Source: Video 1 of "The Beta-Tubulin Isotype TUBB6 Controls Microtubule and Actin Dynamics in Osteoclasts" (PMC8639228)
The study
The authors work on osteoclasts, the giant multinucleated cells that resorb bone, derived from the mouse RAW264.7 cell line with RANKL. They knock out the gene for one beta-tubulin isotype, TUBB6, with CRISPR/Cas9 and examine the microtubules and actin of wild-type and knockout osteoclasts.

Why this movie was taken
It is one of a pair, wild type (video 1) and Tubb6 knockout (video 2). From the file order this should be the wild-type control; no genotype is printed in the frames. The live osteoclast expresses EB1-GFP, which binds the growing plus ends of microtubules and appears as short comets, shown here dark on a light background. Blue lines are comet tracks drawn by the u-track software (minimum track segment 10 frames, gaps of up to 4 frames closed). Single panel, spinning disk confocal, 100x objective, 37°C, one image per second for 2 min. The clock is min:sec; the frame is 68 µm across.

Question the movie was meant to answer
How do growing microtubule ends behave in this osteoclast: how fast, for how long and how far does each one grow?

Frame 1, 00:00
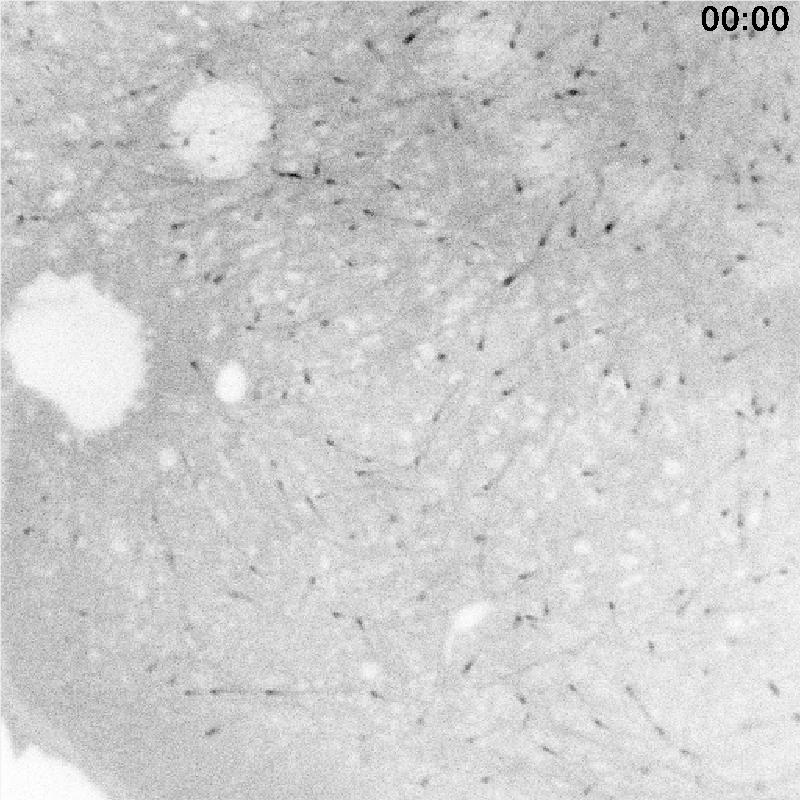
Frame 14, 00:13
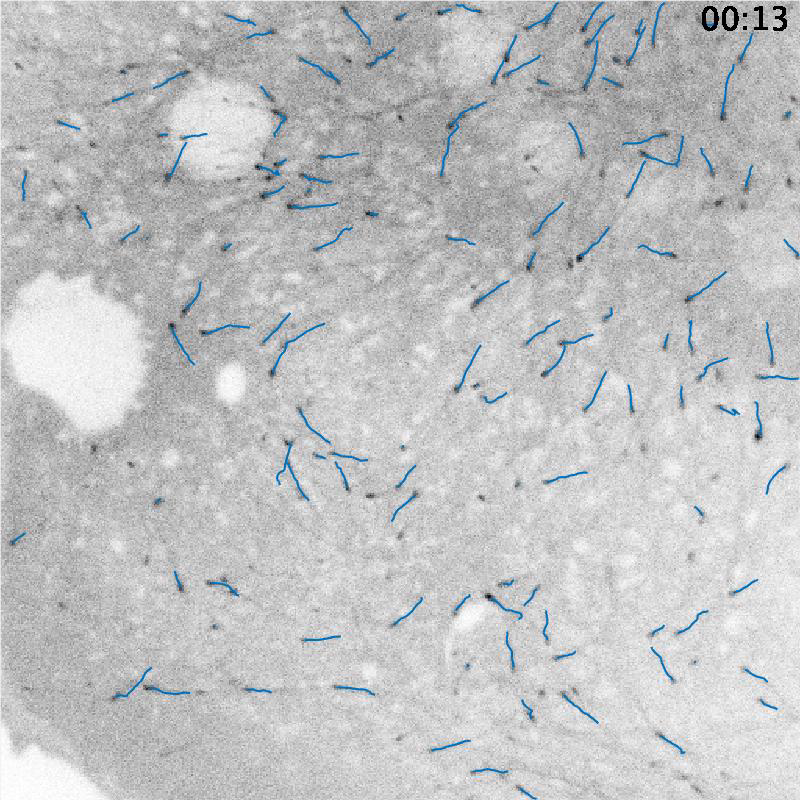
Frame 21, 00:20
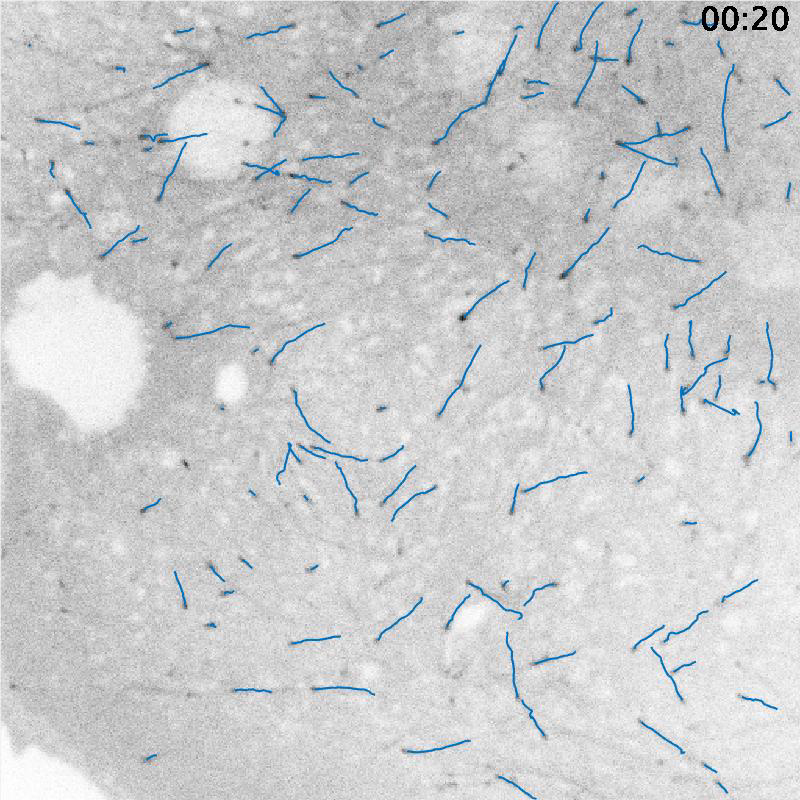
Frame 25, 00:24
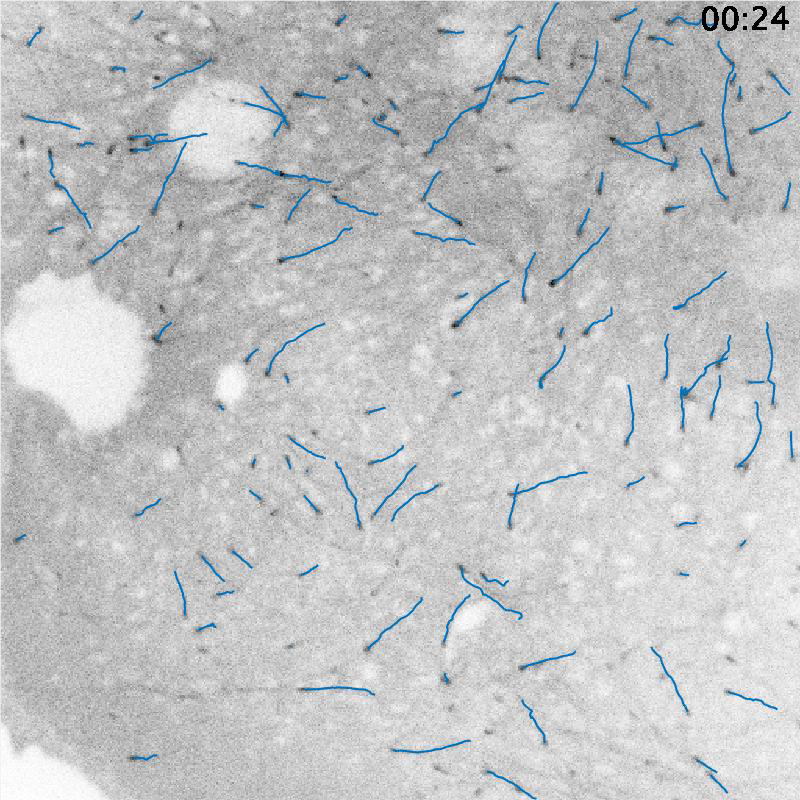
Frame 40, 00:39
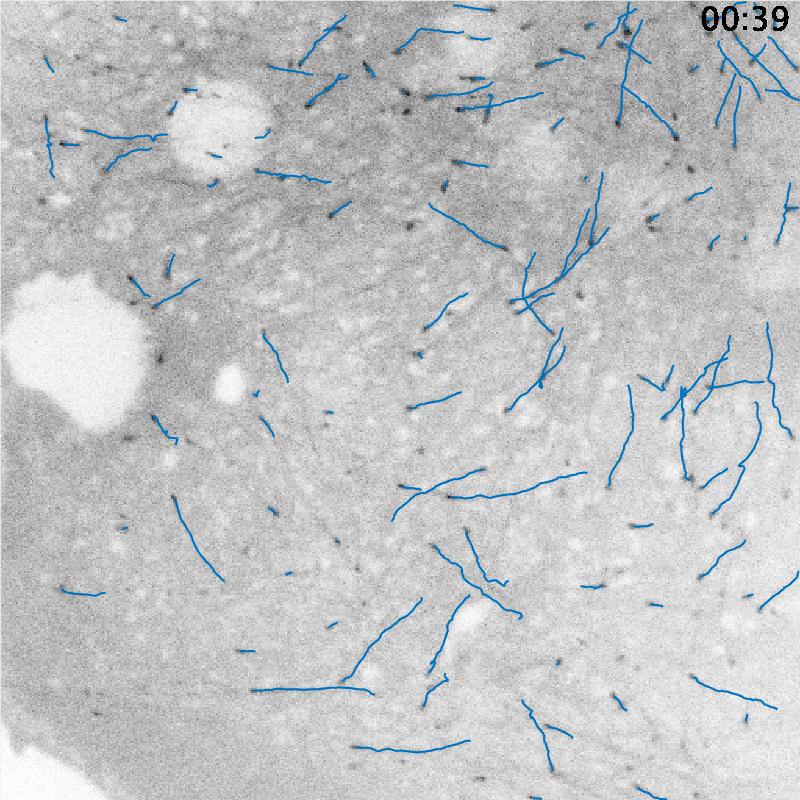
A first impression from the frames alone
The most EB1-rich comets at the start become unusually long-lived runs. Seen: at 00:00 two comets in the central close-up are clearly darker than their neighbours. One keeps a strong comet for at least 40 s and builds the central run that reaches about 18 µm. The other keeps growing until at least about 00:37. Both far outlast the 16 s median. Known: in purified systems, larger EB caps go with more stable ends. Inference: in this osteoclast the EB1 load of an end may help predict how long it grows, which would partly explain why lifetime varies so much more than speed. Caveats: it rests on two comets; bright comets are also easier to track, may lie in better focus, or may be two ends on a bundle.

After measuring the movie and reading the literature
Bright microtubule tips are not clearly longer-lived
Two unusually bright growing microtubule ends in one osteoclast did keep growing for a long time, but across 256 other ends in that cell and 171 in a knockout cell, early brightness was at most a weak guide to how long an end grew, and the link disappeared once tracking problems were controlled.

What cannot be tested comes first. There is one cell per genotype and one focal plane, so depth of focus is uncontrolled, and nothing here tests cause.

The sighting is right. In this osteoclast two growing microtubule ends carry far more EB1-GFP than their neighbours at the start: they are first and second of 29 readable frame-1 tracks, with 2.7 and 2.5 times the median signal. Both run long, 68 s and 38 s against a cohort median of 23 s. The longer one is bright only for about its first half minute, then runs beside other comets, so shared paths remain possible. Two other bright spots in the same close-up were gone within about ten seconds.

The generalisation is not supported. I read lifetimes from how long each blue track stays on screen. In 256 wild-type tracks, EB1 in the first 5 s did not predict lifetime (rho 0.013, interval -0.10 to 0.13); in 171 knockout tracks rho was 0.09. Cox models with speed, local EB1 and position gave 0.92 (0.79-1.06) and 0.90 (0.75-1.08) endings per SD. With signal-verified tracks and a common detection threshold they gave 0.99 and 0.98.

Several measurements lean the other way. The wild-type frame-1 correlation is 0.38 (p 0.04), falling to 0.30 (p 0.13) without the two named comets; the knockout partial value is 0.39 (p 0.05). Runs over 30 s are commoner in the brighter half, 35 of 143 against 22 of 142 in wild type (p 0.010). That becomes p 0.041 when shuffled within regions and 0.11 without the named comets. Knockout incident tracks show 32 of 86 against 21 of 85 (p 0.038; 0.23 within regions). EB1 at 10-15 s into a run gives rho 0.19 (p 0.04) in wild type only. These are uncorrected for many tests.

The measurement is not blind: it sees EB1 fall before a run ends in about three quarters of tracks and finds an injected correlation of 0.4 in 96% or 84% of simulations. It finds 0.2 in fewer than half, so a weak effect stays open.

Earlier work fits a short memory. In purified microtubules EB load reports stability at that instant (PMC4829430); in cells EB-3 comet length follows preceding growth (PMC8606533). That this explains the null is inference. The source paper does not test single comets, and its averages oppose the idea: knockout ends have shorter EB1 signal but longer growth time.

Conclusion: a true sighting of two comets, without support for EB1 load as a useful predictor in these two cells.

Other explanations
1) A weak real effect, about 10% fewer endings per SD of EB1, mostly among the longest runs: about 25%. For: same direction in both cells before controls, and the values against my reading listed above. Against: ratio 0.98-0.99 once signal is verified and a common threshold is used; no significance within regions for incident tracks. Not excluded: a true correlation of 0.2 would be found in only 44% (WT) or 33% (KO) of simulations. 2) Tracking: brighter comets are easier to follow, and crossing lines lengthen overlay lifetimes. Partly shown: the overlay outlasts the traced signal by >8 s in 36 of 385 and 25 of 268 tracks, and the trend shrinks under controls. Caveat: the signal filter removes dim comets more readily. 3) Two or more ends on a shared path for 608,227: about 35%, not exclusive of the main explanation. For: integrated signal 2.7 times the median, a comet passing close at frames 10-18, parallel streaks after about 30 s. Against: a compact single spot at the start; the neighbour appears about 1 µm behind rather than visibly splitting off. 4) Drift, bleaching or scaling: drift under 1 px, background stable; rejected.

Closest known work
Nearest, PMC4829430 (opened by passages): purified microtubules; the EB (Mal3) signal just before tubulin washout correlates with the delay to catastrophe, and the correlation declines when the signal is taken seconds earlier. Same: EB load against later survival of the same end. Differs: purified, washout delay of seconds, not undisturbed growth for tens of seconds in a cell. PMC8606533 (opened by passages): EB-3 comet length in cultured cells correlates with preceding, not subsequent, growth velocity; decoration time about 2 s. Differs: velocity, not lifetime. PMC7018511 (opened by passages): slower GTP hydrolysis gives longer caps and more stable microtubules in vitro; between tubulins, not between ends in one cell. PMC13322201 (opened by passages): EB1 comet length against growth rate through the cell cycle; no lifetime prediction in the passages read. What is left as new is only a mostly negative test in one osteoclast per genotype; searches 18-20, 25, 26, 29, 30 found no such single-comet test in osteoclasts.

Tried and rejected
My own detector and linker gave 165-980 detections per frame and broke long tracks (14 s for the 68 s comet); its lifetimes were dropped. A first overlay reader gave mostly 2-3 s fragments and a spurious rho of 0.19-0.24; dropped. The version used gives a lower limit near 10 s and medians of 17 s (WT) and 19 s (KO); it recovers only tracks that start clear of other lines, 385 and 268 after path checks. A first Cox fit had unreliable standard errors and was replaced by one with exact second derivatives. The two 120 s knockout readings are overlay errors: signal lost at about 11 and 36 s. Several long wild-type frame-1 lifetimes are doubtful in the same way (84, 47 and 52 s; signal lost at 19, 8 and 9 s). Dropping all flagged tracks leaves the frame-1 rho at 0.42 (n 22, block-shuffle p 0.03), which goes against my reading.

